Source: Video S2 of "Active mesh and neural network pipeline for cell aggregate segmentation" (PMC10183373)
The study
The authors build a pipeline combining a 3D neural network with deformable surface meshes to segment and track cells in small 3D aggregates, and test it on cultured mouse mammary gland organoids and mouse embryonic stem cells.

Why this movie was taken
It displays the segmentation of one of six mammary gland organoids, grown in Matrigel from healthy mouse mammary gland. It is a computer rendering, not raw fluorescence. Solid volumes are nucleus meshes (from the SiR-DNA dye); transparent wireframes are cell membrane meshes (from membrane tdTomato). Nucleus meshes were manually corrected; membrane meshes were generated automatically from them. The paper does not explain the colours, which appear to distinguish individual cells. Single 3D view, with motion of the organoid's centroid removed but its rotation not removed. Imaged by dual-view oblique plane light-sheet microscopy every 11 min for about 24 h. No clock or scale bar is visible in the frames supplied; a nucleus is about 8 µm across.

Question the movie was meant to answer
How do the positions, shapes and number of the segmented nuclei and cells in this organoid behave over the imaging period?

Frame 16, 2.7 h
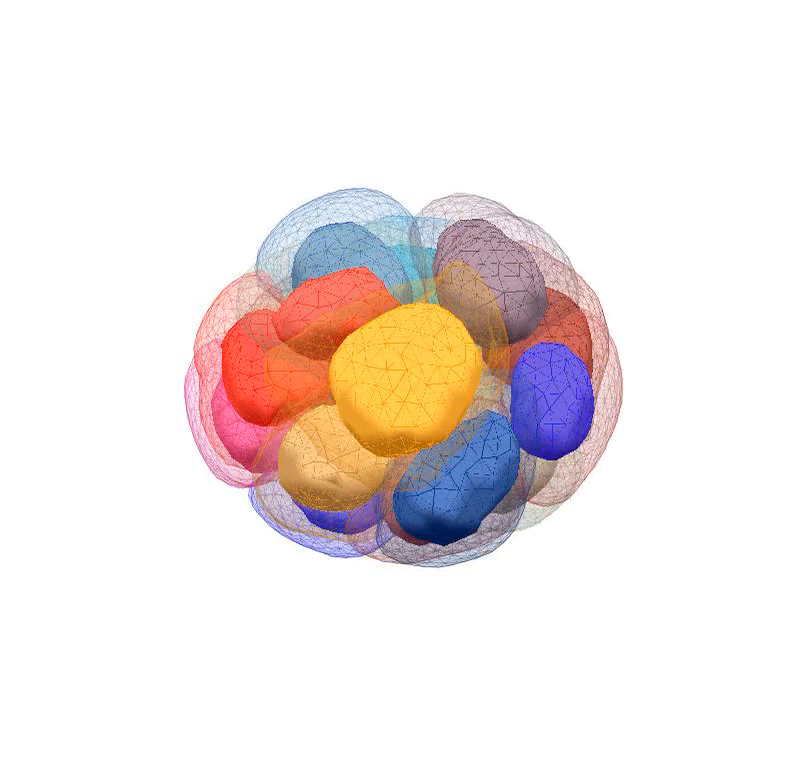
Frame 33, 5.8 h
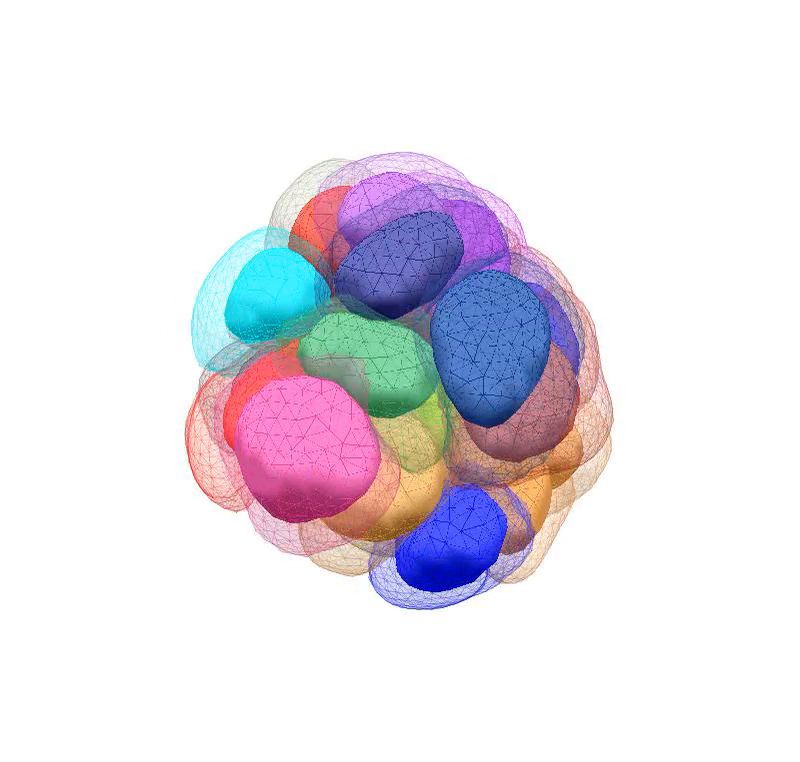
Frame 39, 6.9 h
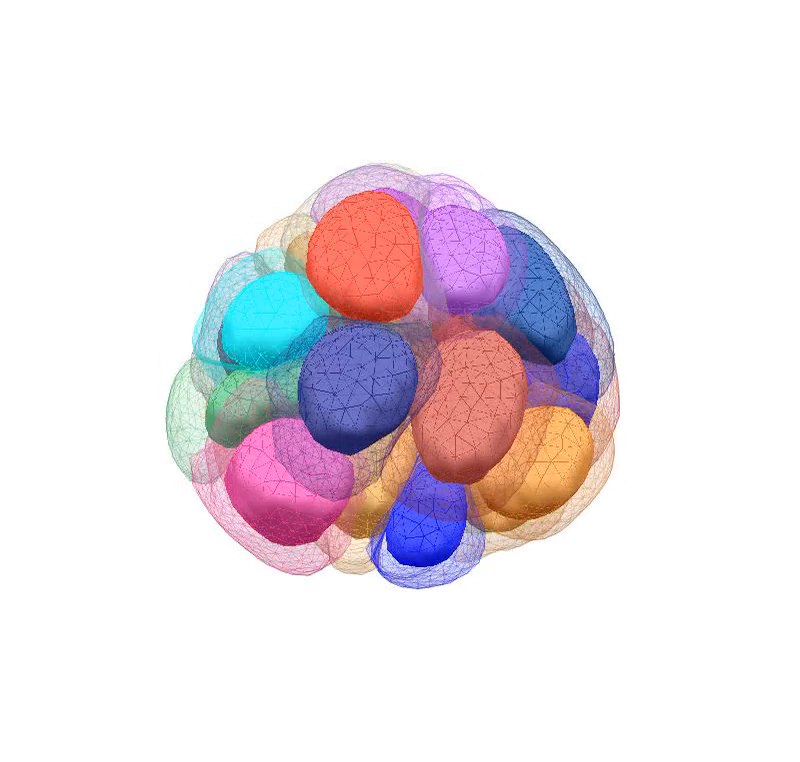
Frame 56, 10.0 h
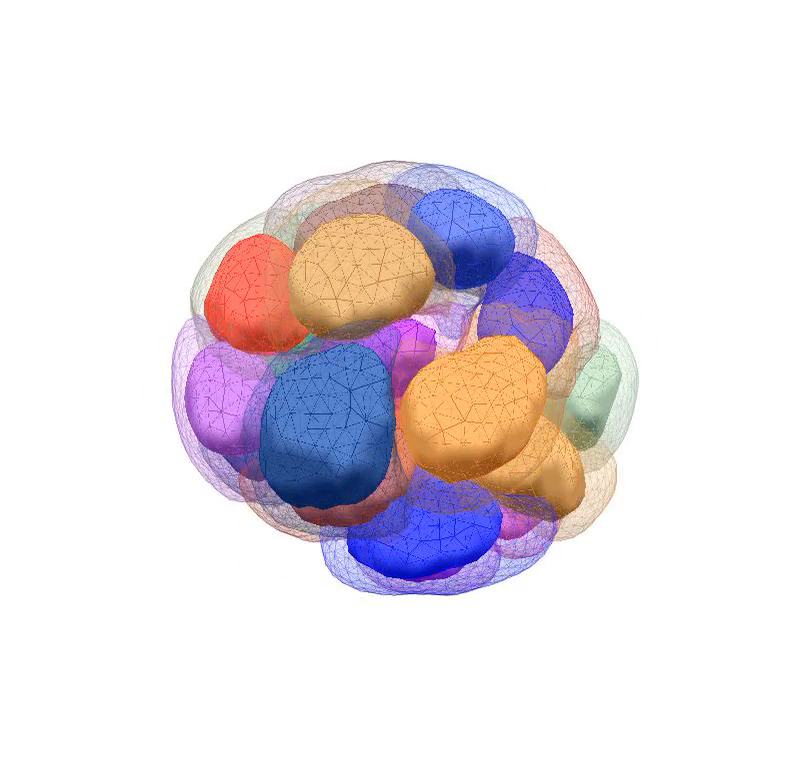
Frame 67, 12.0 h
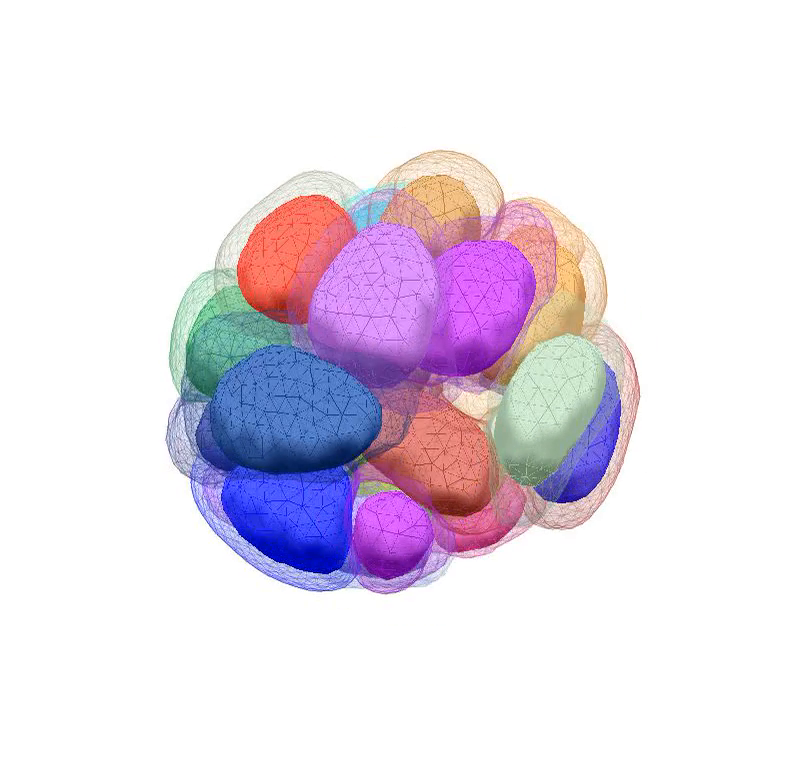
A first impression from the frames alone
One surface cell stays on the same flank for much of the day while neighbours stream past, and it is never seen to divide. Frames: a nucleus with a constant label, inside a membrane with a contrasting constant label, appears on this flank in nearly every sheet from 2.7 h to about 16.4 h. It then shifts only locally, to the lower flank by 17-18 h, and reaches the facing side after 21 h. The most telling interval is 7.5-10.0 h, when adjacent cells cross the whole face while this cell stays at the edge. It follows the swirl only modestly at 13-14.9 h and is single at 24.0 h. Inference: it could lie near a recurring rotation pole, or it could be more firmly attached to the matrix and act as a drag point or pivot. The second reading could explain loose coupling and a wandering axis. The notes treat near-stationary cells as axis cells one interval at a time and never ask whether the same cell recurs.

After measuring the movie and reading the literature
One lingering cell, but not an anchor
In one mouse mammary organoid an undivided surface cell does stay on the same side for about 15 hours, but it moves about as much as the few neighbours measured and shows no sign of being an anchor or of sitting at the rotation axis; the organoid as a whole keeps changing its direction of turning and makes little net rotation.

What could not be tested comes first: attachment to the matrix is not imaged, nothing is perturbed, and only a 2D rendering is available. Cause is therefore inferred.

The cell is real. One indigo nucleus in a salmon membrane sits on the right flank from frame 12, keeps both colours through the interval when others cover it, and is still single at the end. For 14.7 h its direction stays within 36 degrees of its mean.

It is not still, and it is only partly exceptional. Of three long-lived labels digitised, a bright-blue one is as confined over frames 12-68 (0.95 against 0.96), though less so over 12-92 (0.90 against 0.95). The indigo cell's movement per 44 min is ordinary among five labels. In the interval called most telling (frames 42-56) it moved 33 degrees, while three of five other cells moved less and two moved far more. So neighbours do stream past, but others stay behind too.

Is it an anchor? The rotation fitted without it predicts its motion (r 0.67-0.69, 55 steps), with a smaller residual than other flank nuclei. Those steps miss most of the telling interval, so I digitised it separately: over frames 42-56 its residual is 29 degrees, below three of five others. Within shorter stretches it does lag (8 degrees against 27 predicted, frames 42-47) and has the largest residual of seven (23, frames 47-50), which I count in favour of an anchor. Is it at a pole? No step of 22 has the axis within 30 degrees; in the telling interval the bright-blue cell is the one near the axis.

The better account is organoid-wide. In three of three other organoids rotation keeps its direction (autocorrelation 0.64-0.88 after 1.1 h) and virtual surface points disperse (median 0.32-0.57). Here the direction is lost (0.18) and points stay on one side (0.80-0.86). Against this, rigid rotation alone never gave this cell's dwell in 2,000 virtual points, so slippage, or weak attachment, must add to it. Having been selected as the most confined of many cells, it may simply be the tail.

The source plots short, tangled tracks for another lineage here (Fig. 5B) without comment; Figs 2, 6 and 7 do not address dwell. The nearest paper opened describes random axis reorientation and fluctuations around rotation in other spheroids. What remains new is one cell's dwell time in one organoid.

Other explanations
1) Anchored cell, drag point or pivot (about 12%). Predicts low movement and high residual. Against: movement ordinary among 5 labels; residual lowest of 5 per 44 min (10.8 deg; others 11.8-18.6) and not above others in frames 42-56. For: dwell beyond the rigid null; no division; in frames 42-47 it moved 8 deg where 27 was predicted (residual 18, second of 7) and in 47-50 its residual of 23 was the largest of 7. Adhesion is not imaged and ablation cannot be run, so the mechanism is untested.
2) Near a recurring pole (about 5%). Against: median angle to the axis 68 deg per frame against about 60 for other flank nuclei, 0 of 22 44-min steps within 30 deg, 66 deg over frames 42-56, where the bright-blue cell is the one near the axis (5 deg).
3) Label reuse or tracking error (about 5%). Against: colours continuous through the gap, nuclei manually corrected. For: rendering only; raw data not available.
4) Display or centroid effect (about 3%). Against: same display shows circulating labels in 3 of 3 other organoids.

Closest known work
PMC10039078 (opened), nearest: rotating spheroids whose axis is 'commonly stable, but undergoes random reorientations', with cell velocity fluctuations measured around global rotation. Same: axis reorientation plus fluctuations. Differs: persistently rotating spheroids; no single-cell dwell in the passages read. Left as new: only a dwell time for one cell in one organoid.
PMC10903482 (opened): human mammary organoids; alveoli rotate persistently, branches show back-and-forth motion with cells remaining in one branch. Differs: collagen, branched geometry.
PMC4686989 (search hit only, not opened): model of coherent rotation under confinement.
PMC10183373 (opened): source; Fig. 5B as above.

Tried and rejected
Automatic segmentation over-fragmented nuclei; replaced by colour-seeded regions and matching. Colour tracking missed frames 27-41, 48-75 and 95-112, which include most of the telling 7.5-10 h interval; I therefore hand-digitised 8 cells over frames 42-56 and refitted leave-one-out. The 43 deg slide was withdrawn for 32 deg. Single-cell prediction by long integration accumulates error. Video S8 was uninformative by eye. Not run: dwell of every nucleus, raw images, adhesion markers, ablation (not available). Six searches were mostly off topic; a check found the nearest paper.

